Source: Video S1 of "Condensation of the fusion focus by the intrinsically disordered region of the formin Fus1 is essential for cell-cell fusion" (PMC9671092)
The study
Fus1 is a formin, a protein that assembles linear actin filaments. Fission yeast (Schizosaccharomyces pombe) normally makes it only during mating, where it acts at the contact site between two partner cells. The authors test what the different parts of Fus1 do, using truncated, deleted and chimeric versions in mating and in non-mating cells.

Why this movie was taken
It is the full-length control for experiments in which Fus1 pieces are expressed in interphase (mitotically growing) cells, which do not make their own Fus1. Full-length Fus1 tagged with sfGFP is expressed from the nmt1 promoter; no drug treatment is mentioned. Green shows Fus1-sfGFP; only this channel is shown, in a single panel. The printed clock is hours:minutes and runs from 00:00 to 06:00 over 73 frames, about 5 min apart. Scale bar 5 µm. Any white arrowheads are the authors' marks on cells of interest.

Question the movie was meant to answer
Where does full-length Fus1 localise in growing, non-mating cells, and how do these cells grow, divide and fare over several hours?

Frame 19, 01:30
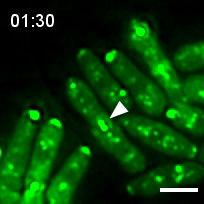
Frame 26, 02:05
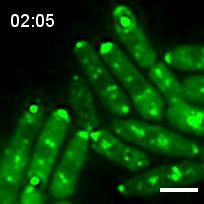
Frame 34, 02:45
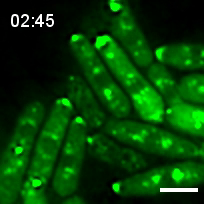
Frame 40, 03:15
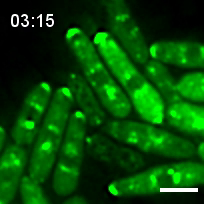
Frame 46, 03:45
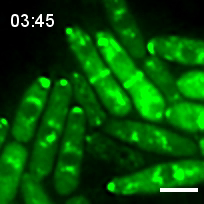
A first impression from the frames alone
Form of Fus1 at the division plane, axial clump or transverse band, tracks whether daughters lyse. Frames: both arrowheaded cells reach separation with one compact Fus1 clump elongated along the cell axis across the division plane. Both hinge there, and a daughter narrows, turns granular and dims. The upper daughters instead had a broad transverse band that split or dispersed to both sides, and they separated intact with more diffuse Fus1. The second arrowheaded cell shows no clear transverse band in the sampled frames. Inference: the geometry of condensed Fus1, not its amount, may decide whether wall digestion or septum assembly goes wrong. A clump spanning both daughters could focus secretion on one spot of the septum edge, a single-cell version of the mating focus, or could block full septum closure. The bottom-right cell kept a large focus and survived, but that focus went to one daughter, so straddling may be the critical feature.

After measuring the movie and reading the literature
Fus1 clump shape does not predict daughter-cell lysis
In yeast cells forced to make the mating protein Fus1, both divisions that ended in cell death had a compact Fus1 clump bridging the daughters, but at least two of seven surviving divisions made a similar bridge after first showing a band.

Growing fission yeast do not normally make Fus1. Here they are forced to, and the authors mark two dividing cells that will lyse. The first reader proposed that lysis follows when Fus1 forms a clump along the cell axis rather than a band across it. The tests of cause (septum stain, secretion markers, an actin-dead Fus1, uninduced cells) cannot be run on this movie, and the only other movie shows mating pairs.

The lysing cells are described correctly: 2 of 2 have an axial clump. The central cell's clump is partly transverse at frame 13 and axial by frame 18. The second cell shows no band; a ball grows at the plane and stretches to about 1.6 by 1 µm. The upper daughters dim about 15-35 min after hinge or notch, as the clump breaks. Dimming is firm for the central cell. For the second it is weak: its disc had read as low before, so lysis there rests mainly on granular look and the authors' arrowhead. Its lower daughter did not clearly dim.

The contrast with survivors fails. Of eight surviving divisions, two clearly go from band to straddling axial clump: bottom-right (about 3 by 1.8 µm across the notch, resolved at frame 63) and early lower-left. The latter's upper daughter lives to become the second arrowheaded cell; its lower daughter, at the field edge, ends dim and thin-tipped but bounded. Two more survivors are ambiguous because the clump merges with neighbouring clusters. One band disperses. Two survivors show no band in the frames viewed, and one separates too early to judge. So the axial clump is often a late stage, not a marker of death, but the sequence is not universal. The exact test I ran gave p = 0.17 on nine of these ten divisions, which cannot exclude a raised risk.

What remains is that a focus at the division site sometimes precedes lysis. The source paper already states this and suggests concentrated secretion. Figures 1, 2 and S1 do not compare forms. The nearest independent result is loss of Ync13, where septum-building machinery crowds at the centre of the plane and cells lyse at separation. This makes misdirected secretion plausible, without testing it for Fus1.

A bridge outlasting separation without a complete preceding band remains possible but weak: the top survivor's band was hardly wider than the central lysing cell's, the early lower-left survivor kept a bridge about as long, and lysis could itself break the bridge. Scoring many divisions for bridge duration with a septum stain would decide it.

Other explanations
1. Clump geometry decides lysis (the first reader). For: 2 of 2 lysing cells. Against: at least 2 of 8 survivors have a straddling axial clump. The exact test I ran used nine divisions (2/4 straddling versus 0/5) and gave p = 0.17; counting the two ambiguous survivors as straddling would weaken it further. Too few events to exclude a raised risk. About 15%.

2. Failed septum closure, with the bridge as a sign of an open pore. For: the bridge breaks within about a frame or two of dimming in both cells. Against: the early lower-left clump is also continuous for frames 19-23 and rejoins later; loss of signal in a lysing daughter would itself erase its half. No septum stain. About 15%; may coexist with the best reading.

3. A neighbour's Fus1-capped tip attacks the site. For: it reaches the central division as it hinges (frames 20-21). Against: absent at the second site, so 1 of 2. About 5%.

4. Lysis unrelated to Fus1, or imaging stress. No uninduced control. About 5%.

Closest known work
Nearest: PMC9671092 (source, opened). Same movie, same link of a division-site focus with lysis, same suggested cause. Left as new: only the shape sequence and the survivors with straddling clumps, which are descriptive.

PMC12574955 (opened in passages) and its preprint PMC12132233 (opened in passages): in ync13 deletion, Rga7, Rng10, Bgs4 and Ags1 concentrate at the centre of the division plane, septum edges are poorly supplied and cells lyse at separation. Same: centre-focused secretion machinery and lysis at separation. Different: loss of Ync13, no Fus1 expression.

PMC5409535 (opened in passages): rng8/9 loss de-focuses the Fus1/Myo52 focus in mating; mentions lysis from deregulated fusion attempts. Mating only.

PMC12578440 (not opened; abstract): septins keep the exocyst at the division-plane rim; no Fus1 in the abstract.

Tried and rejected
Clump versus band as predictor: at least 2 of 8 survivors show both. Absence of a band: 2 of 8 survivors show none in the frames viewed, and one more cannot be assessed. Amount of Fus1: saturated; saturated area peaks at 50 and 36 pixels in the lysing cells, 113-132 in four band-forming survivors, but 54 in the top survivor and 40 in the second central one, so it does not separate them either. Neighbour contact: 1 of 2 lysing cells. Exact test: p = 0.17 on nine divisions, post hoc. Fixed-disc brightness as a test of survival: unreliable because cells move; fate was judged by eye.

